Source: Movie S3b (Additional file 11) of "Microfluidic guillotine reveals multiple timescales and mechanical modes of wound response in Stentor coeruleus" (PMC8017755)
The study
The authors cut Stentor cells in two with a microfluidic "guillotine", follow how the fragments respond and heal, and use chemical treatments to ask which cell components take part.

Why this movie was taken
It is a check on one treatment, potassium iodide (KI), chosen to target the myonemes, contractile fibres beneath the cell surface. The file is captioned as a KI-treated cell; the text describes such cells as unwounded and poked with a glass needle. An untreated cell is shown in a separate movie. The protocol is 1% KI in spring water for 5 min, a wash, then use within 30 min. Single panel, greyscale, apparently transmitted light; no fluorescent marker is described, and nothing in the frames labels the treatment or the needle. The printed clock runs from 0 to about 1851 ms; the frame rate is not stated for this movie. Scale bar 200 µm.

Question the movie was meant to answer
Does a KI-treated cell change its shape or length when poked with a needle, and if so, when and how fast?

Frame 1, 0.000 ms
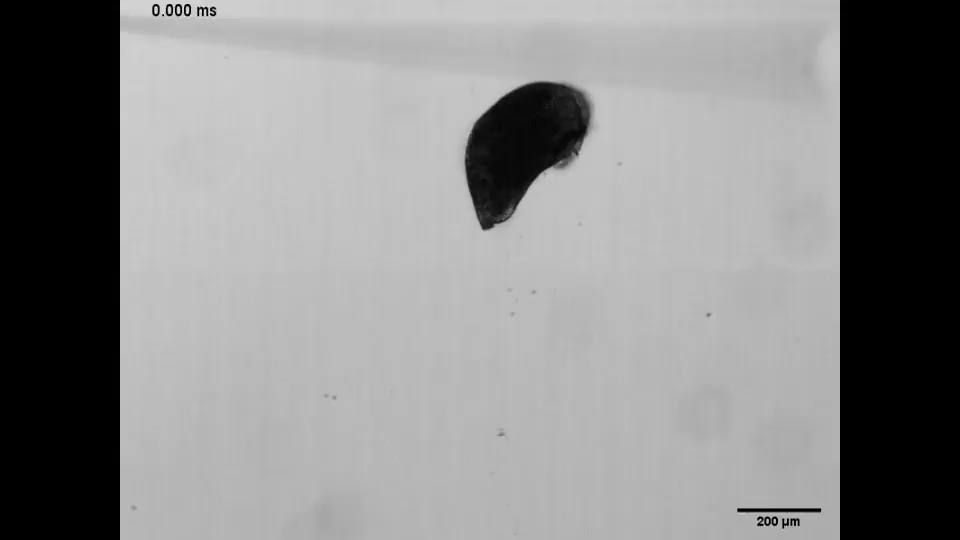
The system is one Stentor cell, a trumpet-shaped ciliate with a ciliated feeding band around its broad anterior end and a narrow posterior that carries the holdfast. Two sets of fibres run lengthwise beneath its surface. In untreated Stentor, a mechanical stimulus depolarises the membrane, cytosolic calcium rises, and myonemes built of centrin-like calcium-binding proteins shorten the cell within about ten milliseconds. Microtubule bundles then help it re-extend over many seconds. KI is meant to disable the myoneme step, so the poke asks whether touch can still trigger that fast shortening. A missing response alone would not separate failed myonemes from failed sensing or a weak touch.

The cell now is partly extended: about 400 µm from end to end and roughly half as wide, tapering to a pointed posterior and bent along one side, so it is neither a contracted ball nor a fully stretched trumpet. Its pigmented, granule-rich cytoplasm blocks most of the light. The fuzzy anterior rim is probably the oral cilia, and the pocket on the concave side probably belongs to the mouth region. The faint tapered shadow beside the anterior is probably the needle, out of focus; contact cannot be judged. This shape is the baseline for any contraction.

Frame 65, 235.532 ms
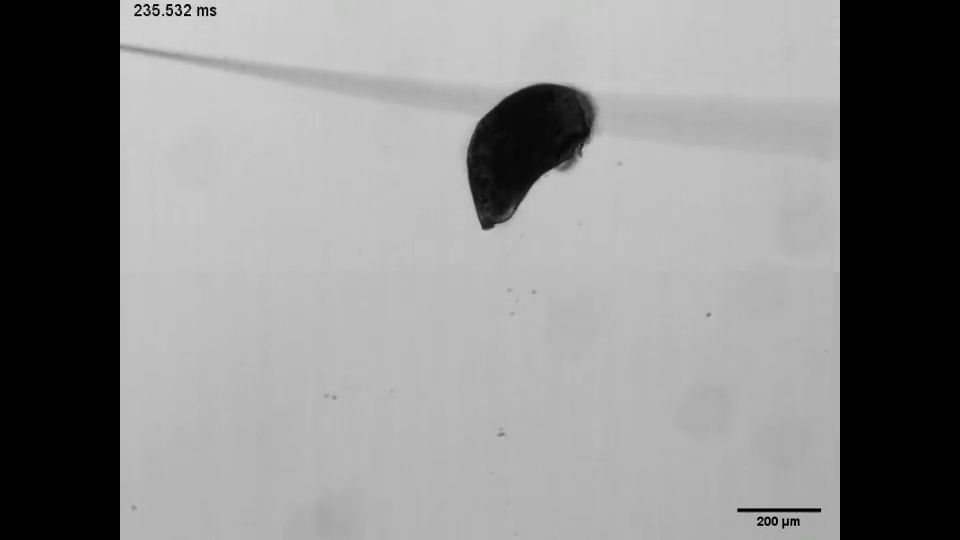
The cell holds its partly extended shape, so no myoneme-type contraction has fired during these 236 ms. Its length, its bend and its pointed posterior all match the baseline, and the anterior shifts by only a few micrometres. Untreated Stentor shortens within about ten milliseconds and takes many seconds to re-extend, so a full contraction could not have come and gone unseen here.

This is not yet evidence that KI worked, because the cell may not have been touched. From roughly 80 ms the needle moves toward the cell, and by the end its shaft crosses the anterior half in projection. The shaft is still blurred beside a sharp cell outline, so it probably lies at another depth, and the cell surface is neither dented nor pushed aside. The membrane's mechanosensitive response has probably not been tested. Small changes in the fringe near the mouth probably reflect beating oral cilia, but individual beats are not resolved.

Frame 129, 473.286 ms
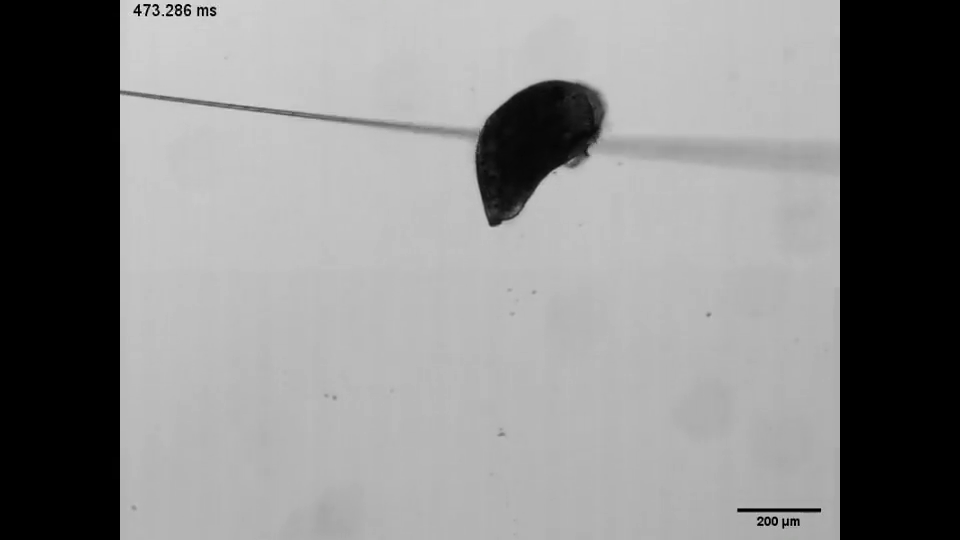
The cell still has not contracted: it stays about 400 µm long, bent and pointed at the posterior, so no myoneme-driven shortening has fired by 473 ms. It does travel gradually, by about 15 to 30 µm, mostly toward its anterior side, with the front moving slightly more than the posterior. Debris around it stays put, so this is neither stage movement nor broad flow. Slow ciliary swimming is the likeliest cause, since the fringe near the mouth keeps changing form, though a light push or water dragged by the needle could contribute.

The needle meanwhile sweeps down across the cell's mid-anterior body, and its thin part sharpens where it meets the convex flank, so it is probably approaching the cell's depth. Light contact is now possible, but the flank shows no clear dent. The cell's unchanged length is therefore consistent with disabled myonemes but does not yet demonstrate it, because the mechanical stimulus itself remains unconfirmed.

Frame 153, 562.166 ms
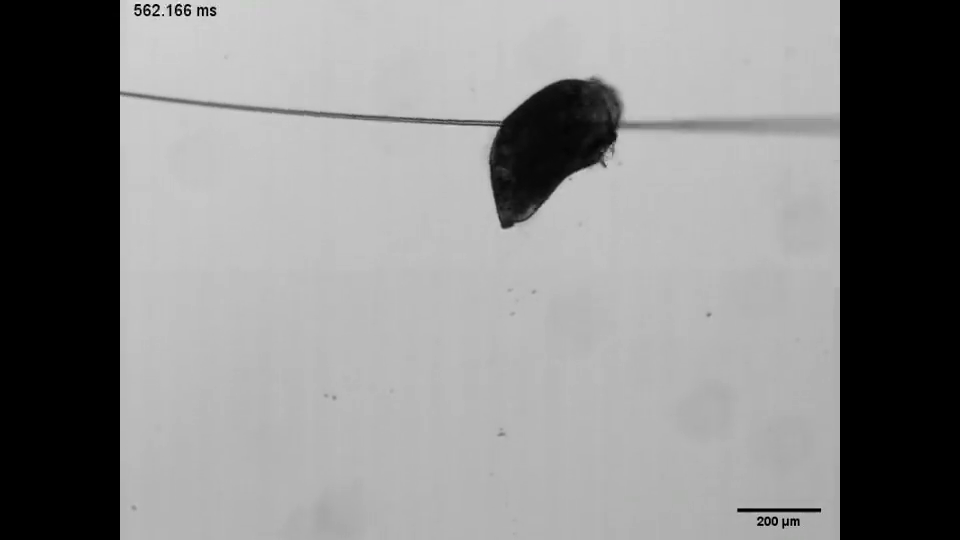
The cell is probably now being pushed by the needle, yet it does not contract. At first the posterior and convex flank shift by roughly 30 µm within about 30 ms while the anterior moves only about half as far. The body then swings partly back as the needle reverses its sweep, and moves forward again in the last 15 ms. End-to-end length stays near 400 µm throughout, so this is displacement and slight rotation of an intact shape, not myoneme shortening.

Jerky motion that follows the needle's reversal suits contact, or water dragged by the shaft, better than steady ciliary swimming, which I had favoured. The shaft is also sharper and newly curved beside the flank, as if loaded, although drag could bend it too. No dent is visible. The changed mouth fringe probably reflects body rotation or beating oral cilia. If contact is real, the unchanged length supports a myoneme block, though failed sensing or a weak stimulus remains possible.

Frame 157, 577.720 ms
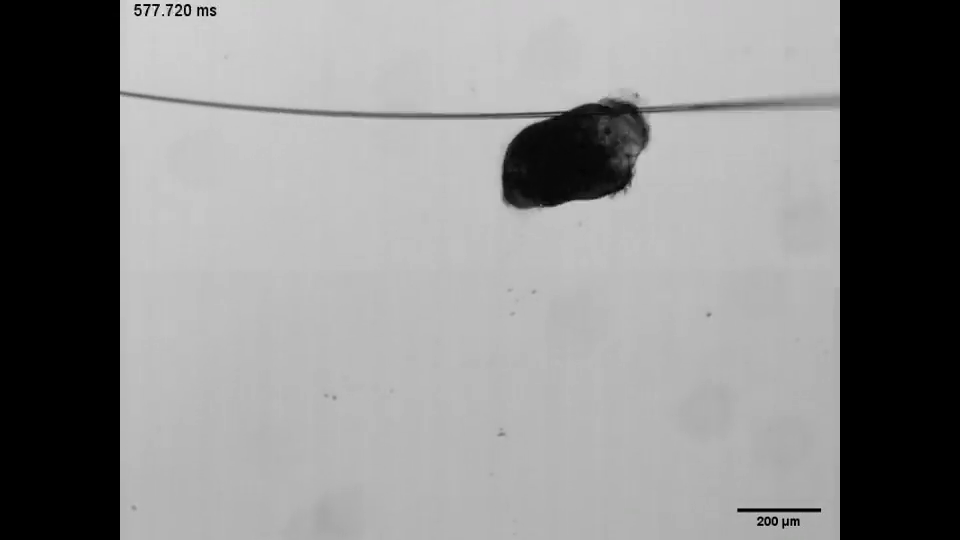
The cell is now changing shape as well as position, and this may be the start of a contraction. Until about 569 ms it keeps its length and taper but slides about 35 µm forward, anterior first. Then, in under 10 ms, the pointed posterior becomes broad and blunt, the concave flank nearly straightens and the long axis turns by roughly 20 to 25°. Projected length falls only modestly, from about 425 to 395 µm. The two ends converge across the needle's line while the shaft itself shifts the other way, which a simple push would not explain.

This speed suits calcium-triggered myonemes, so some contractility may survive KI and my tentative support for a block is weaker. The untreated cell in the companion movie loses only about 12% of its length, mostly within some 15 ms, so a modest loss does not count against contraction. However, that cell widens by about 10% as it shortens, and this one does not widen. Rolling or tilting beneath the shaft could foreshorten the tapered posterior in the same way. The paler anterior, probably the frontal field turning into view, favours at least some roll. Continued rounding and widening would favour contraction; recovery of the taper within milliseconds would favour tilt.

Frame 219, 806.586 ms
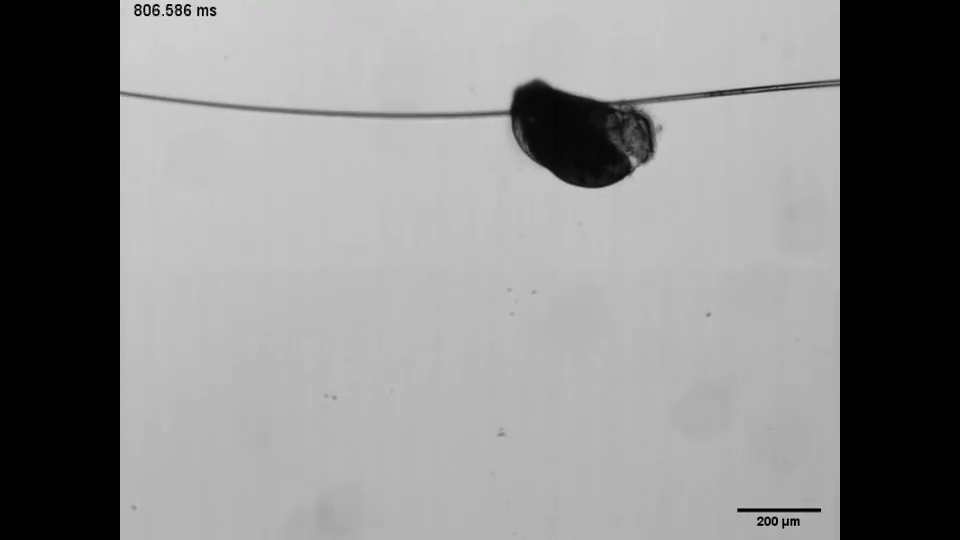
The cell keeps turning and bending against the needle, and it stays shorter than at baseline, so this stretch does not by itself separate tilt from a modest contraction. Another 25 to 30° of turn is over by about 613 ms, while length falls on from about 395 to 365 µm, most of it by 600 ms. The posterior then hooks up past the shaft until about 691 ms, as the needle's free section lifts. Cell and needle become nearly still together, so the motion is probably passive and contact is now likely.

End-to-end length then stays at about 360 to 375 µm for some 200 ms, roughly 10% below baseline. In speed, size and persistence that resembles the untreated companion cell, which loses about 12% and had not re-extended when its movie ended some 170 ms later. The difference is width: the untreated cell broadens by about 10% and rounds up, whereas this body narrows slightly, from about 235 to 225 µm, and stays bent. A cell of fixed volume that truly shortened should broaden, so roll and tilt are likelier, and the frontal field and mouth region that stay turned into view fit that.

A partial contraction by incompletely blocked myonemes therefore remains open, and the case for a block is no stronger than before.

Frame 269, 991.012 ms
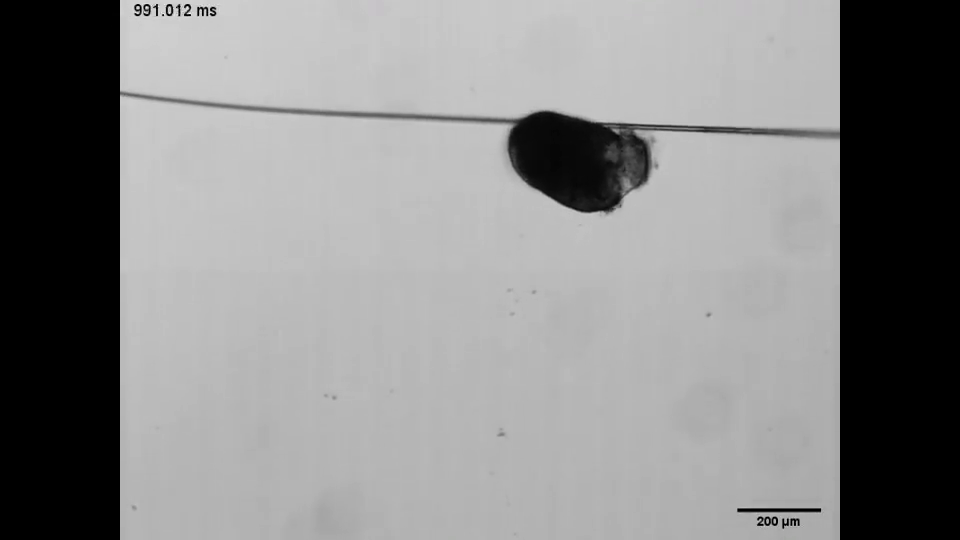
The cell is losing its bend and hooked posterior, but too gradually for an ordinary myoneme twitch. It holds the hooked form until about 869 ms. Over the next 120 ms the posterior knob rounds off and the concave flank becomes straight to slightly convex, while the needle's free section swings back down and the cell travels with it. The posterior drops about 70 µm, roughly twice as far as the anterior. This coupling strengthens the case for contact and suggests passive unbending as the load changes, probably with further roll that hides the tapered tip.

Projected length falls only slightly, from about 370 to 350 µm, without widening, so the cell is stubbier than at baseline but not rounding up. The shifting fringe along the anterior margin is probably oral cilia turning into view. No new fast contraction fires here. Whether the length lost near 570 to 600 ms was foreshortening or a partial contraction by incompletely blocked myonemes is still unsettled, with the lack of widening favouring foreshortening.

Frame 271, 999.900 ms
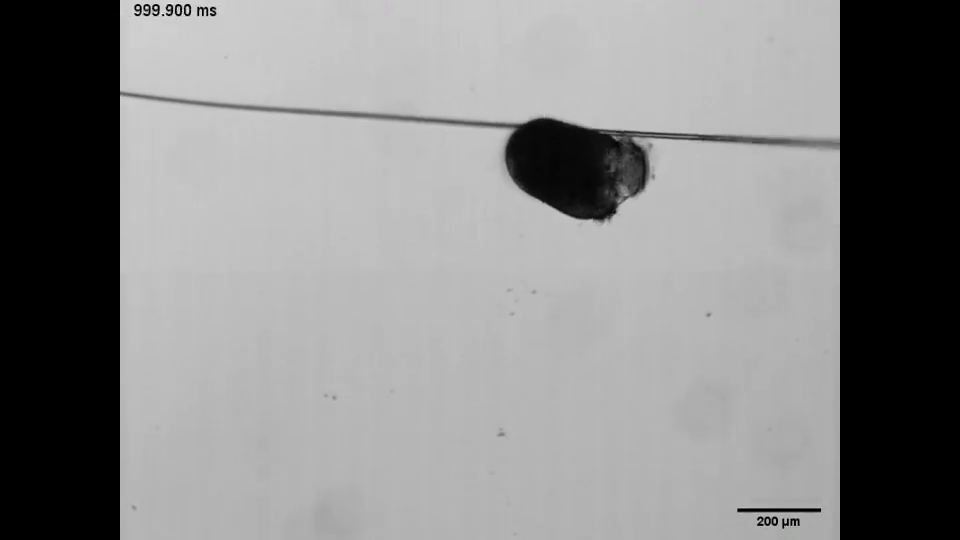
The cell is being carried with the needle and shows no contraction in these 9 ms, about the time an untreated Stentor needs to shorten fully. Posterior and anterior now move together by roughly 15 to 20 µm, whereas the posterior moved further in the previous interval. Projected length stays near 340 µm and the blunt posterior barely changes.

That is about 2 mm per second, faster than Stentor usually swims. The nearby shaft sweeps the same way over a similar distance, so pushing, adhesion or dragged water explains the motion better than cilia do. The pale anterior region narrows slightly and the ciliary fringe at its corner stands out more, probably because the cell is still rolling a little or its oral cilia are beating.

The steady length does not support a fast shortening now under way, but 9 ms is too brief to exclude the slow, partial shortening considered earlier. A myoneme block remains likeliest, with failed sensing still possible.

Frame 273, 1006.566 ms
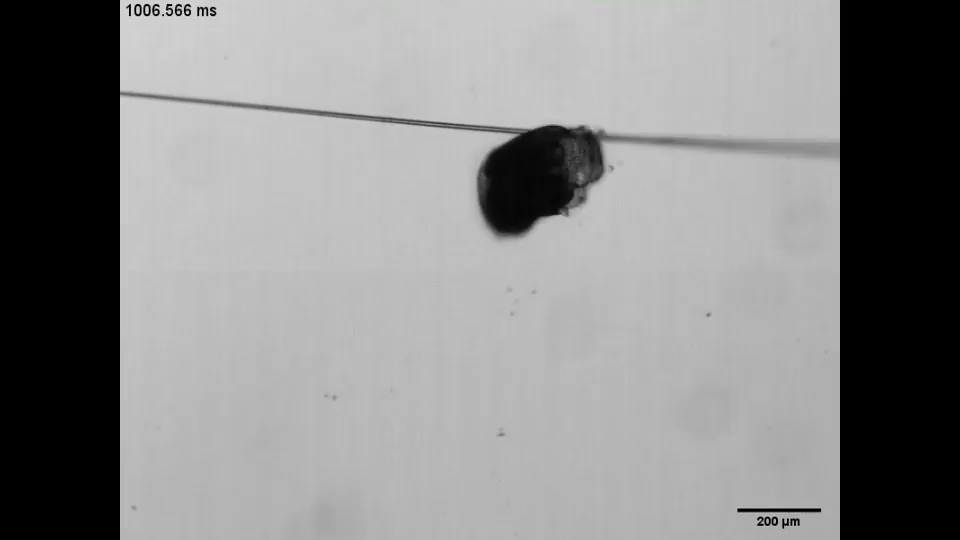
The cell is abruptly reoriented against the needle, but this is not a clear myoneme contraction. For the first 2 ms it hardly changes. By the next frame, 4.4 ms later, the anterior has shifted about 100 µm toward the former posterior side and the posterior has swung away from the shaft, turning the long axis by roughly 45°. The shaft has straightened and its sharp region has moved, so release of a bent, loaded needle could have rolled the cell. The whole body would have to move at around 20 mm/s. The printed clock advances by one of its usual steps, with no gap, so a real elastic snap is plausible, although frames removed before the clock was printed would look the same.

The longest extent stays near 345 to 355 µm, a concavity returns near the posterior, and the posterior edge blurs, all fitting roll and depth tilt. The body is no broader than before, which argues against a contraction during this step, but partial shortening hidden by tilt remains possible. A lasting compact, widened shape would favour contraction; renewed elongation would support the block.

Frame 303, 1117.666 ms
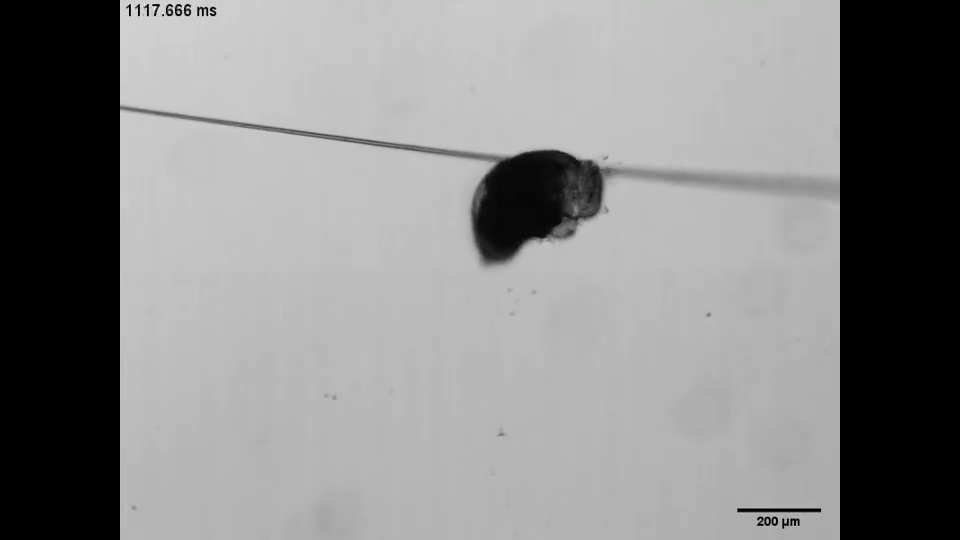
The cell holds its stubby form for about 75 ms, then recovers its tapered posterior far too quickly for re-extension after a true contraction. Up to about 1080 ms it shifts only modestly, mostly in the first 18 ms, with its body beside the shaft. By 1100 ms the posterior tip has moved roughly 50 µm outward while the anterior barely moves, the body narrows and the concave flank deepens. The longest extent rises from about 330-345 to 370 µm.

In untreated Stentor, microtubule-driven re-extension takes many seconds, so regaining a taper within 20 ms points to the body rolling or its posterior tilting back into view. The pale lobe reappearing beside the mouth region fits this, as does the change in the needle's focus next to the cell, which suggests a depth change. Passive unbending could contribute.

This weakens the partial shortening I left open after the turn and favours a myoneme block, although failed sensing would look the same. The extent remains below baseline, so slight shortening is still possible.

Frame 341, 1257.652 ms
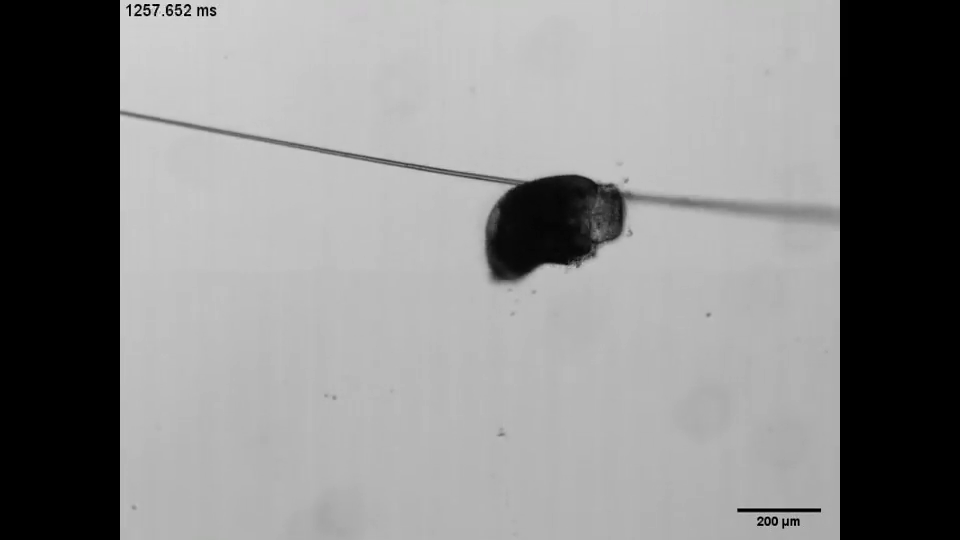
The cell is again carried and slightly turned with the needle, with no sign that its myonemes fire. It shifts about 20 µm in the first 22 ms, stays nearly in place until about 1235 ms, then moves a further 30 to 50 µm in the last 22 ms as the adjacent shaft sweeps the same way. This repeated coupling fits pushing or adhesion, although dragged water remains possible.

The longest extent dips to about 355 µm in the first move, then climbs to about 375 to 380 µm. The concave flank becomes shallower in both moves and deepens again during the pause, a reversal far too quick for contraction and re-extension in untreated Stentor. In the second move the lobe beside the mouth also darkens or passes from view, so the cell is probably rolling or flexing passively.

The regained length therefore persists and grows over about 140 ms despite probable renewed loading, which adds support for a myoneme block. Failed sensing or channels that have adapted to earlier contact would look similar.

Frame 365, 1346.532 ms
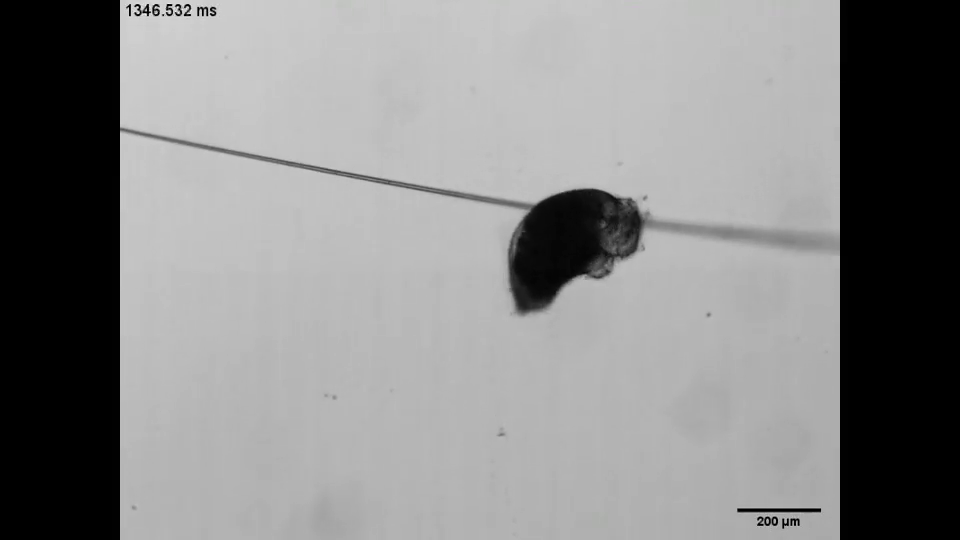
The cell keeps the elongated form it has regained while still moving with the needle, the opposite of a myoneme contraction. In the first 30 ms its posterior swings outward by about 30 µm while the anterior stays nearly in place. From about 1302 ms both ends travel together as the adjacent shaft moves the same way. The posterior narrows and the concave flank deepens again, but the longest extent holds near 375 to 385 µm.

That is within about 20 to 30 µm of the 405 µm baseline, so much of the missing length was probably hidden by tilt, and any lasting shortening is now small. The lobe beside the mouth returns by about 1289 ms, which again fits roll, though passive stretching or drag could contribute. Microtubule-driven re-extension would normally take seconds.

The cell therefore stays long despite prolonged, probable contact, which supports a myoneme block without excluding failed sensing.

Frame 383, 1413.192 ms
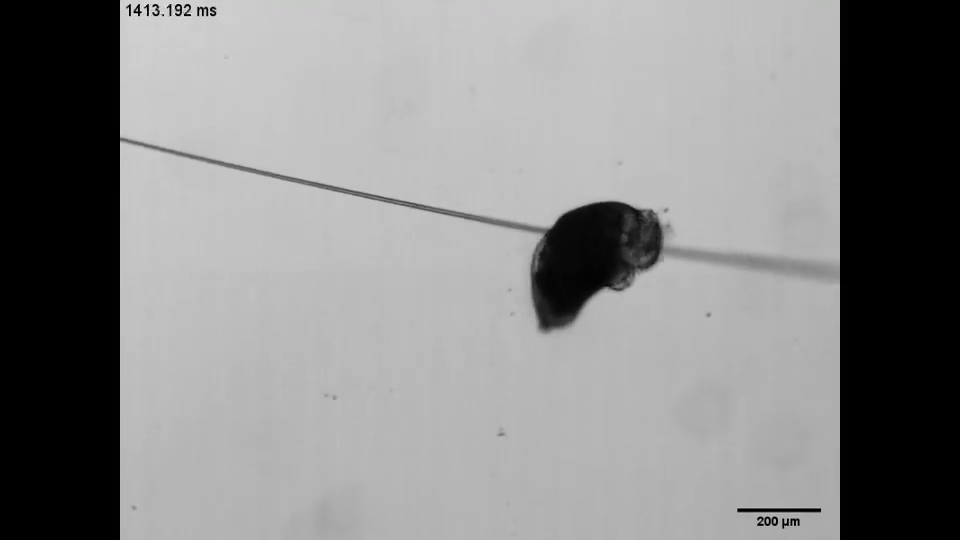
The KI-treated cell stays extended and does not contract, but not all of its travel can be credited to the needle's sweep. Until about 1391 ms it drifts steadily forward by some 30 to 40 µm, anterior leading, while the shaft hardly moves sideways. Nearby debris stays put, which argues against bulk flow. At roughly 0.8 mm/s this is within the range of ordinary Stentor swimming, so beating cilia may be propelling the cell, though lengthwise sliding of the needle would be hard to see.

In the last 22 ms, mostly the final 11, the shaft sweeps across and the cell is carried toward its posterior side, turning slightly. Its anterior lags the shaft a little, which suggests loose contact or dragged water rather than a firm hold. The pale mouth region narrows and the posterior looks more pointed, probably from slight roll.

Longest extent holds near 380 µm during the drift and reaches about 390 µm by the end of the sweep. Persistent length through another displacement fits a myoneme block, but failed sensing remains equally possible here.

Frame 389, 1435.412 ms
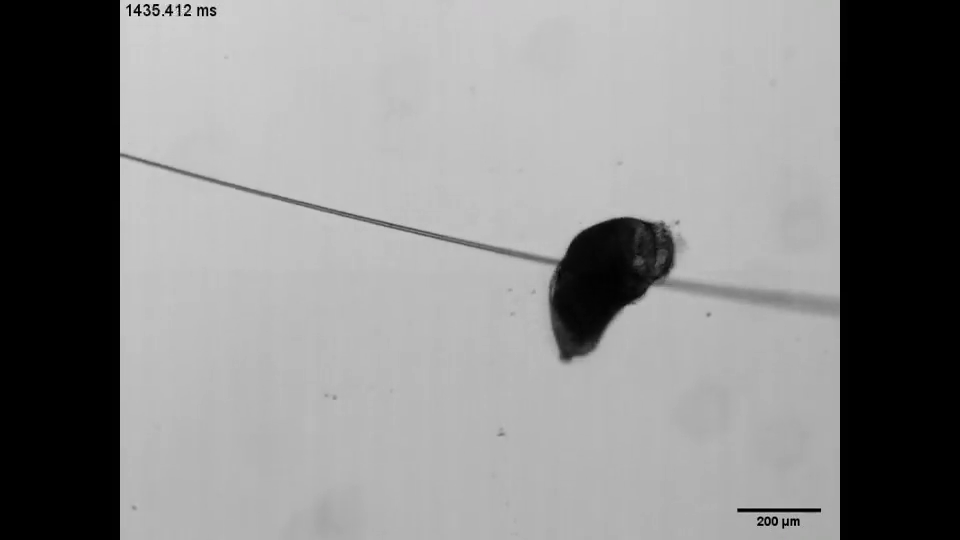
The KI-treated cell is swept along with the needle and lengthens in projection, so its myonemes still do not fire. Over these 22 ms, longer than the untreated companion cell needs to contract, the longest extent rises from about 390 to 405 µm. That restores the baseline, so the lasting shortening I had left open now looks unlikely.

The motion is steady. The posterior travels about 85 to 90 µm, near 4 mm/s, while the anterior covers only about half that and the long axis turns by 5 to 10°. Nearby debris stays still, and cilia would hardly drive a cell this fast. The shaft sweeps 70 to 80 µm the same way and passes the lagging anterior, so it probably slides along the surface or drags water rather than gripping the cell.

The lobe beside the mouth gradually passes from view and the pale region is re-patterned, again fitting passive roll. A myoneme block remains likeliest, with failed sensing still possible.

